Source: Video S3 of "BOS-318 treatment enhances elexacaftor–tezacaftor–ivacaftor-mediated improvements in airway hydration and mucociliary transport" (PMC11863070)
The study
The authors grow primary human bronchial epithelial cells from cystic fibrosis donors (F508del homozygous, or bought commercially) into mucociliary layers at an air-liquid interface. They treat them for 48 h with the CFTR modulators elexacaftor-tezacaftor-ivacaftor (ETI), with the furin inhibitor BOS-318, or with both, and measure ion transport, surface liquid height and mucociliary transport.

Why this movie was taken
It is one of three representative transport videos. Green shows 1 µm yellow-green fluorescent polystyrene microspheres added to the apical surface in 20 µl PBS; the cells themselves are not labelled. Cultures received 30 nM vasoactive intestinal peptide to stimulate CFTR. Filming was 48 h after bead addition, at 37°C and 5% CO2. Single panel. Methods give 10-s videos; this file has 110 frames, with no clock or scale bar. The treatment is not labelled: from file order it may be ETI plus BOS-318, the others being vehicle and ETI alone, but this is unsure.

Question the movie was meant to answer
Do the beads on the culture surface move under this treatment, and if so how fast and in what direction?

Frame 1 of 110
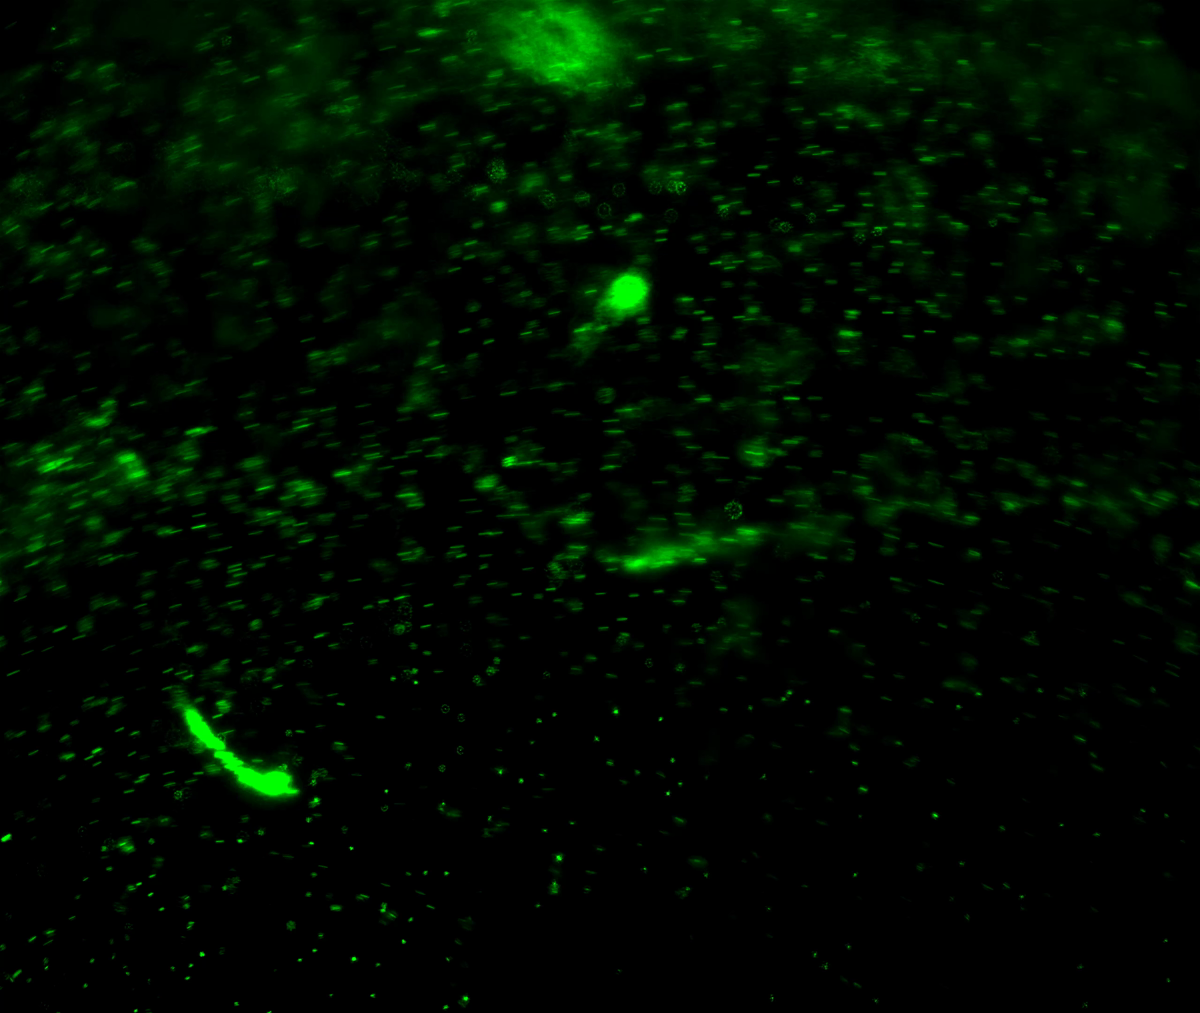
Beneath these beads lies a cystic fibrosis airway epithelium, unlabelled and so invisible: ciliated cells beat in a thin periciliary liquid, and secretory cells supply the mucus above it. Liquid depth depends on CFTR secreting chloride and bicarbonate and on ENaC absorbing sodium. F508del CFTR misfolds and little reaches the apical membrane, so the surface dries and mucus sticks. ETI corrects and potentiates CFTR, VIP stimulates it through cAMP, and furin inhibition should leave ENaC less cleaved and less active [PMC10155048]. The beads test whether the resulting surface can be transported, though this movie's treatment is uncertain.

The cilia already appear to be driving transport: most beads are drawn into short parallel streaks, the distance each travelled during one exposure. Streak direction bends smoothly across the field, and streaks shorten to near-points on the side beyond the curved strand. That fits a swirl whose slow centre lies on that side. In other bronchial cultures such swirls follow cilia whose beat directions are ordered in a circle over many cells, independently of the chamber's shape [PMC5799192]. Bright clumps and the strand are probably beads bound in mucus. Some sharp dots and ring-like, out-of-focus beads show no streak, so they may be stuck or slow. One frame cannot give the direction of travel.

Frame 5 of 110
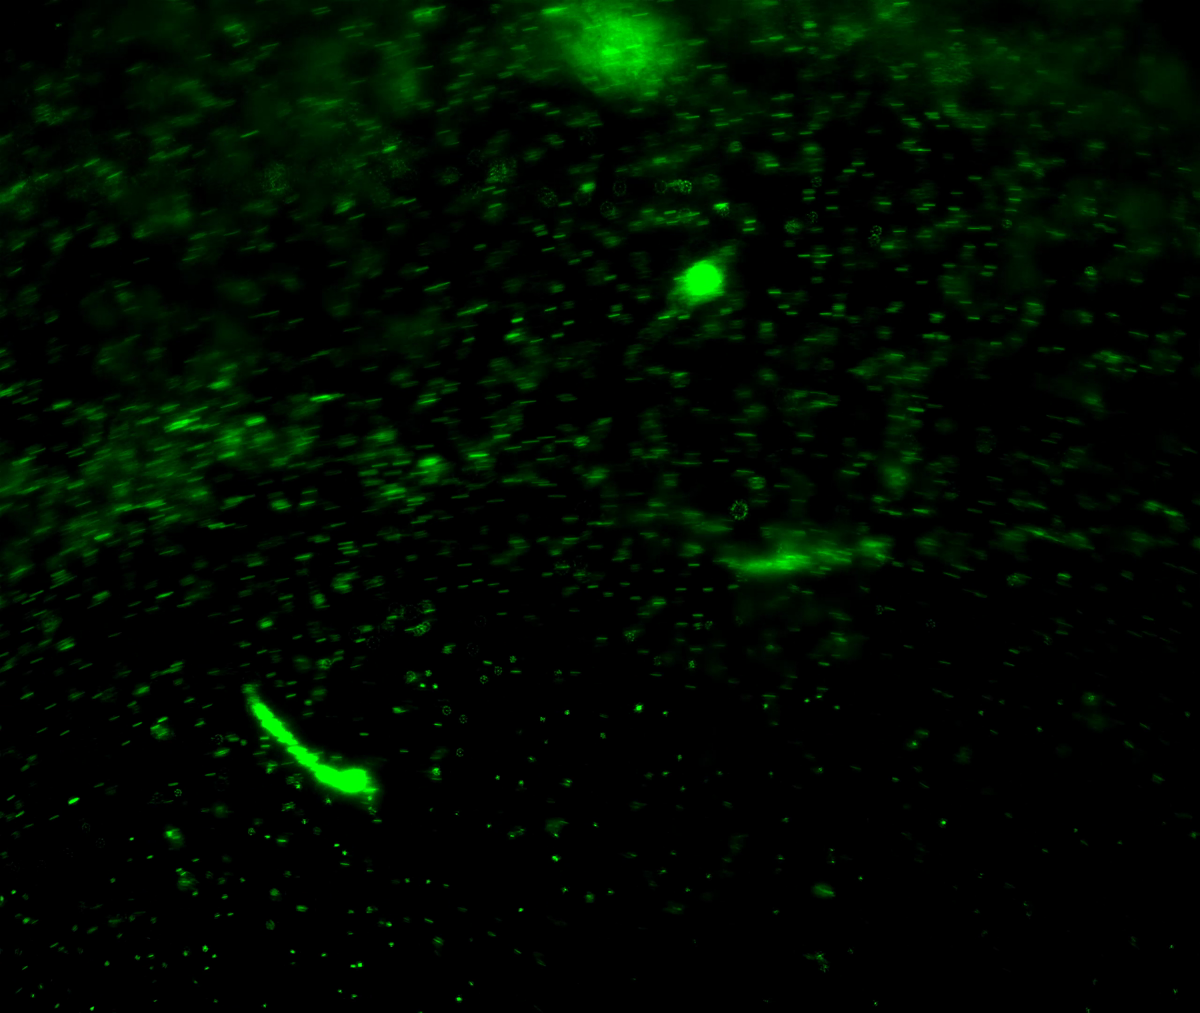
The cilia are carrying the surface liquid and its mucus along a curved path: streaked beads and clumps advance the same way, rising as they enter on the strand's side and levelling off toward the far side. This gives the direction the first frame could not: a clockwise swirl as viewed. Near its slow centre many beads creep only a fraction as far, as expected close to the pivot of a rotating layer.

The round clump keeps its shape, but the strand does not quite: its leading end outruns its tail and it lengthens by roughly a tenth, as a soft gel pulled by uneven flow might, although tilt could look similar. It shows no visible anchoring. The elongated clump travels about one and a half times as far as the strand, while the outermost diffuse clump covers only about three-quarters of its distance. Loose beads are fastest in a middle band and run about a quarter slower farther out. The surface is therefore shearing rather than turning as one rigid raft, perhaps because beat strength or liquid depth varies.

Several ring-like beads hardly shift while streaks pass them, supporting a slow or adherent population, probably held at another height. Without a scale, absolute speed remains unknown.

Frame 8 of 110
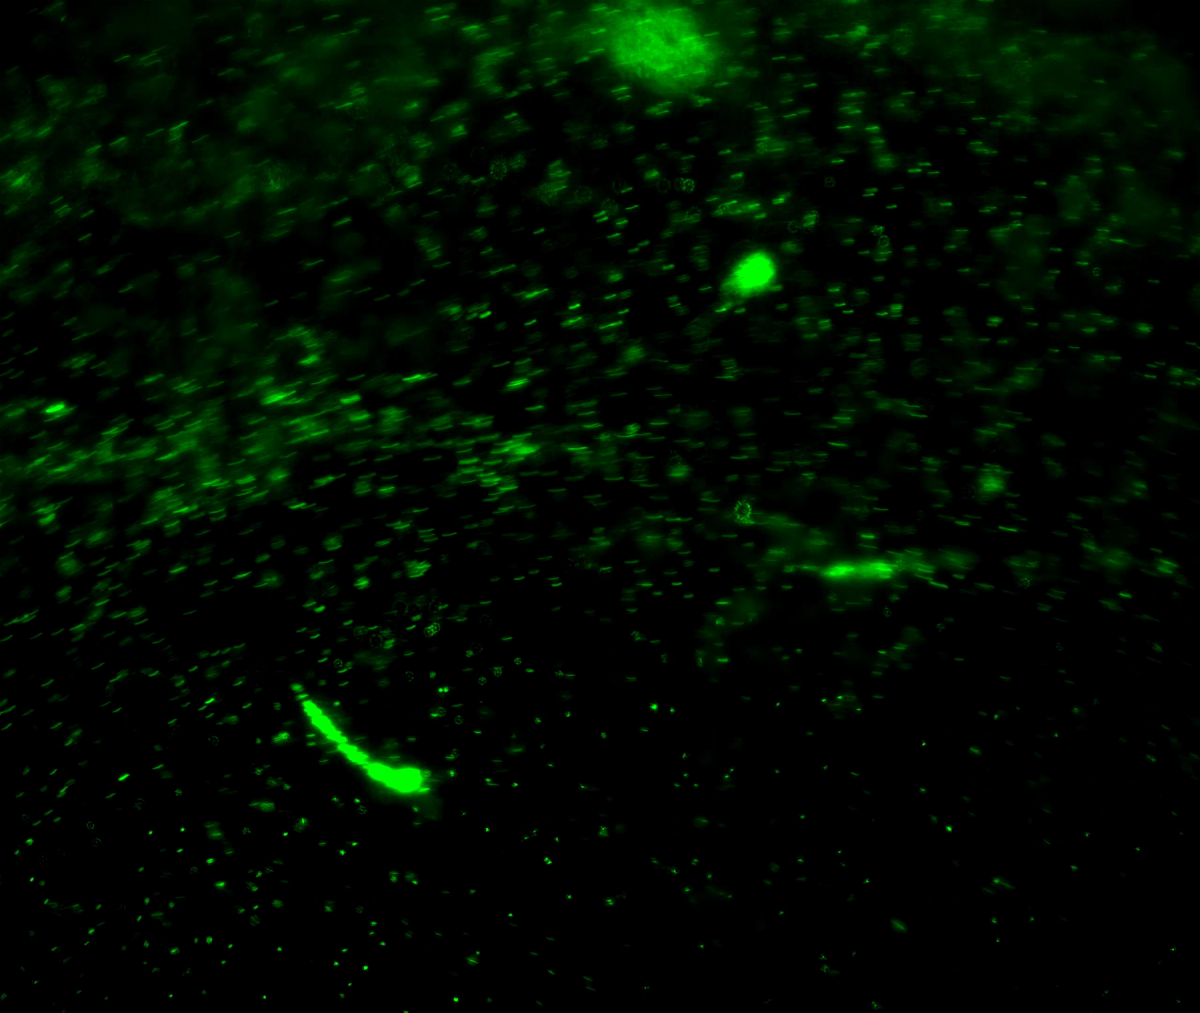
The cilia keep the surface liquid circulating clockwise, with no visible pause or reversal. The strand and round clump again advance by nearly equal steps. The outer diffuse clump still covers only about four-fifths of their distance, so its lag persists.

The elongated clump remains the fastest of the clumps. Its faint trailing end draws in and its bright core becomes shorter and narrower, which fits a loose mucus-bead aggregate being reshaped by shear, although tilt or a change in focus could look similar. The strand stays curved and in one piece, as cohesive gel would.

Beads just ahead of the strand move only about a third as far as it does, and ring-like beads farther out creep or stay put among fast streaks. Distance from the swirl's centre therefore cannot alone explain the slow beads, as I implied earlier. Transport probably also differs with depth: slow beads may sit in a less mobile layer, while mucus rides in faster liquid. The movie cannot establish their heights.

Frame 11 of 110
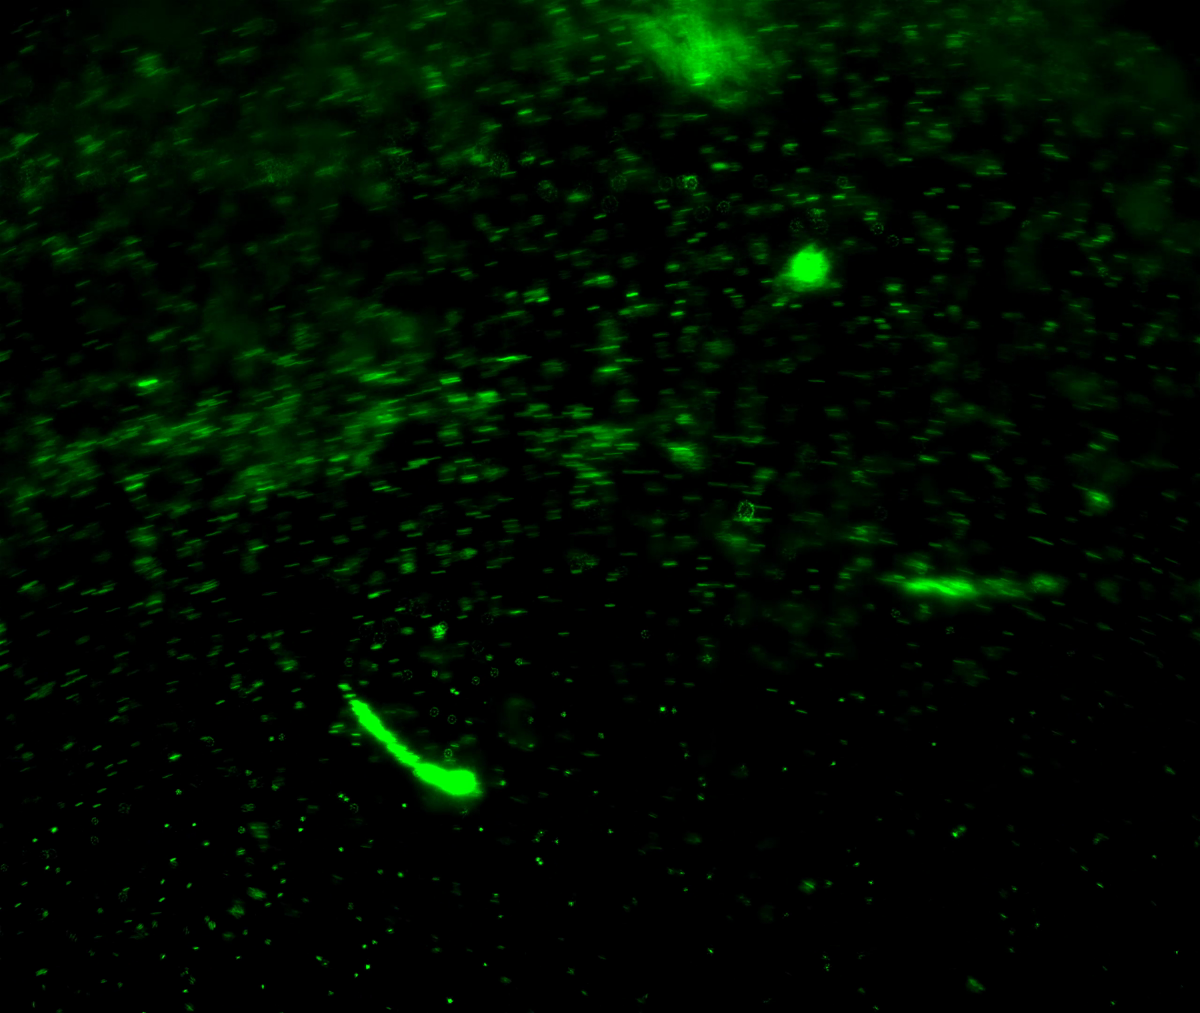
The cilia are still driving the mucus clockwise at a steady pace: the strand and round clump again take nearly equal steps, while the elongated clump moves about one and a half times as far and now starts to bend downward along the curve.

The strand's thick leading end slides past ring-like beads that barely move, without slowing, snagging or bending. That strengthens the idea of separate layers, with cohesive mucus riding in mobile liquid and some beads probably held at another depth. A few sharp beads beyond the strand even creep slightly backward. They may lie past the swirl's pivot or in a weak counterflow at another depth; the shift is too small to decide.

The elongated clump's leading end now draws out into a longer beaded tail, so the shortening I noted earlier did not last. Loose mucus stretched by shear could do this, though tilt or focus remains possible.

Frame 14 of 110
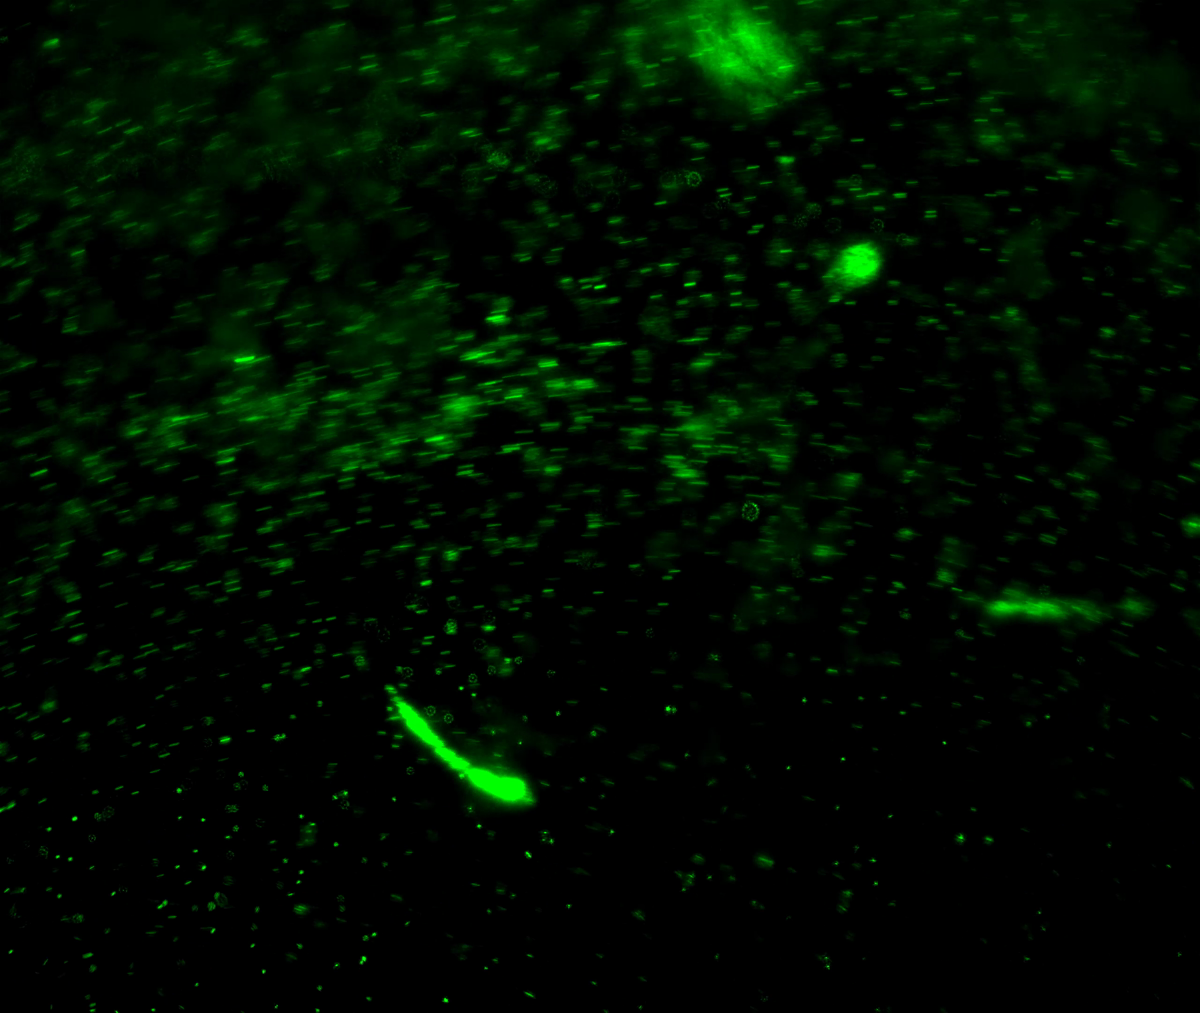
The cilia keep driving the surface liquid clockwise without a pause, and single beads now show how fast it can move. Bright streaked beads in the middle band travel nearly twice as far as the strand or round clump, and a small clump near the far side does the same. The elongated clump advances almost as far as these, although many loose beads beside it go only about half as far. It may therefore ride at a faster height than they do.

The strand and round clump look slow only beside the middle band. Streaked beads close to each of them move at nearly the same pace, so both probably drift with their own local liquid rather than dragging. The outer diffuse clump differs: it covers only about two-thirds of the distance of loose beads around it.

Among the slow beads, those just inside the strand creep forward, while several beyond it slip steadily backward. Streaked beads still pass forward through the same ground. The backward beads therefore do not mark the pivot of the fast layer; they probably belong to a slower layer with its own weak counterflow.

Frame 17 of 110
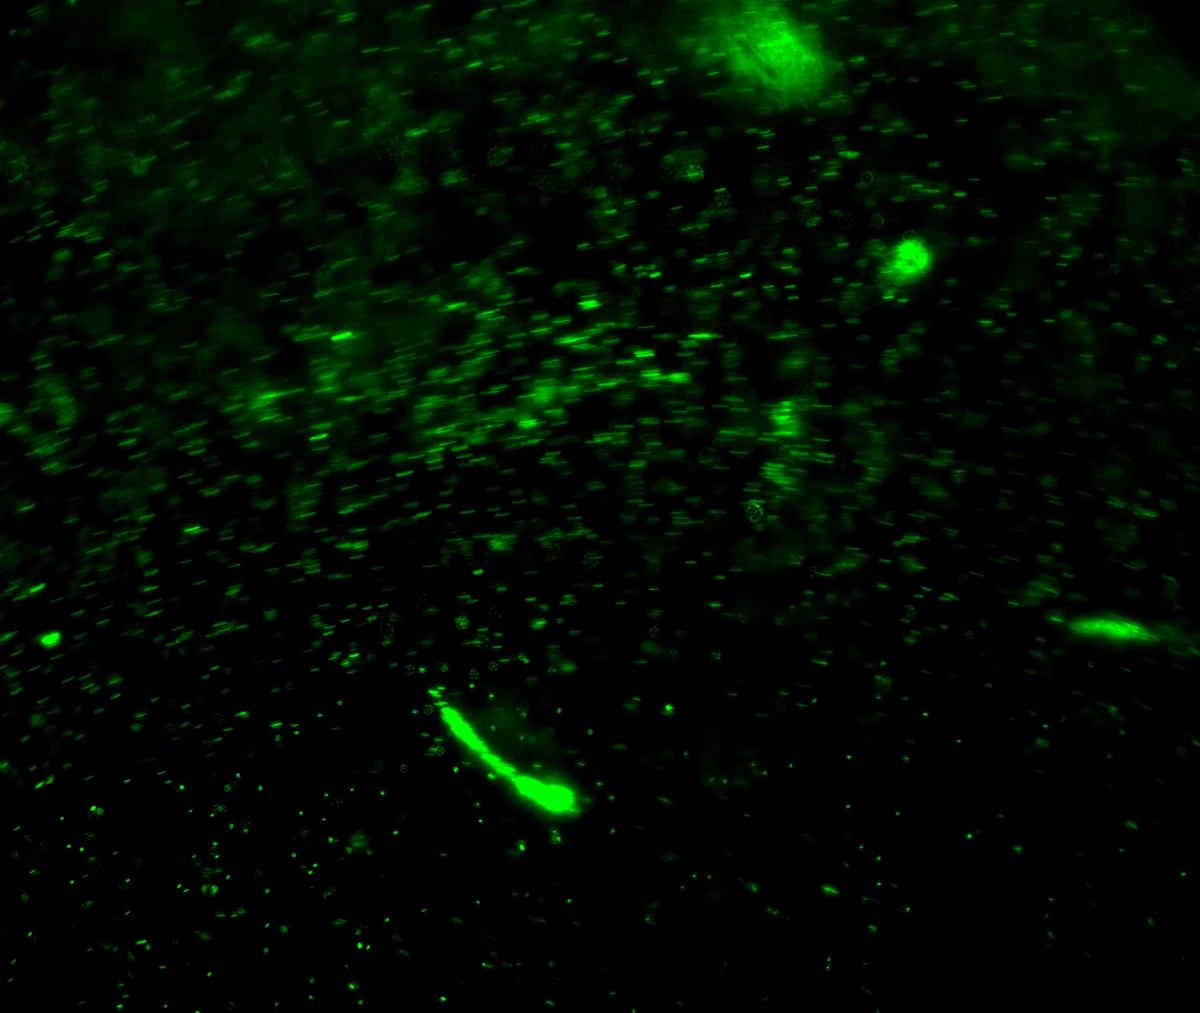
The cilia keep moving mucus clockwise, with the strand and round clump still taking nearly equal steps. Fresh evidence favours layered flow. A cluster of beads sweeps across a ring-like bead that scarcely moves, travelling nearly twice as far as the strand does. Fast liquid and a nearly still bead therefore occupy the same patch of epithelium, probably at different heights.

A small elongated clump beyond the strand's leading end also moves forward and downward, faster than the strand, while sharp beads in that region stay put, creep or slip backward. The mobile layer's centre therefore lies farther out than the slow beads suggest.

The strand is edging inward across its curved path and has lengthened by roughly a quarter since the start, most of it early. Soft gel drawn out by shear could do this, though tilt remains possible. A compact clump now enters behind it and rises along the curve, outpacing it by about 70% in step with the loose beads beside it. That again points to local flow, rather than clump size, as what sets each aggregate's pace.

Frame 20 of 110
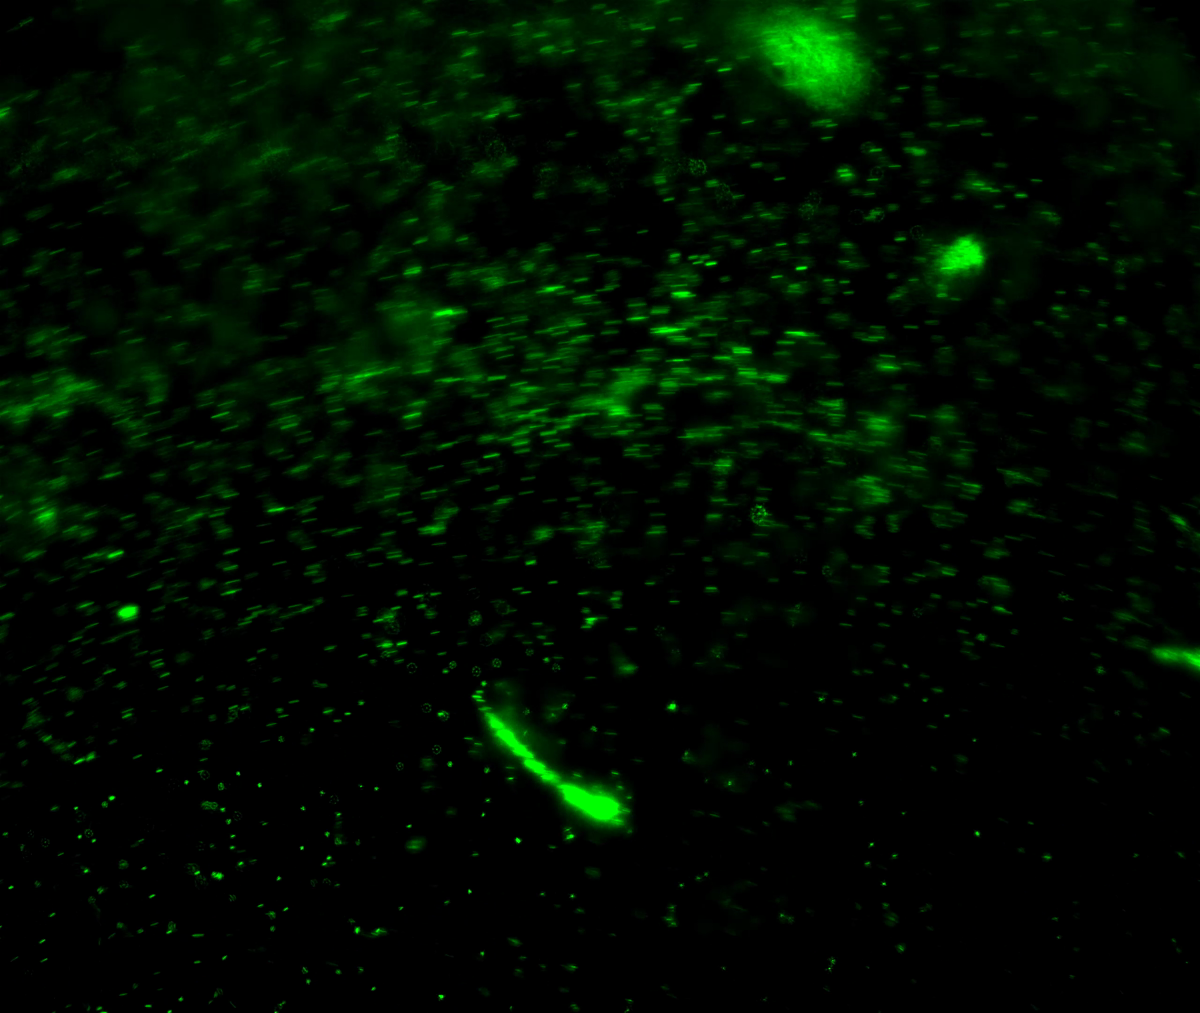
The cilia are still driving steady clockwise transport. The compact clump is the clearest new test of clump speed: it has risen along the curve in even steps and covered about 1.7 times the strand's distance, matching the loose beads around it and close to the fastest single beads. Compact mucus can therefore travel with the liquid. The strand and round clump also move much like the streaked beads near them, so they are probably slower because their local liquid is.

The strand now drifts slightly downward as it advances, so it has passed the crest of its curved path. The neck behind its thick leading end looks thinner and more beaded, while its length hardly changes over these few frames. This could be gel beginning to yield to shear, or a change in tilt or focus. Its tail slides away from ring-like beads that hardly move, again without visible anchoring. The elongated clump is carried downward and out of the field, so its reshaping can no longer be followed.

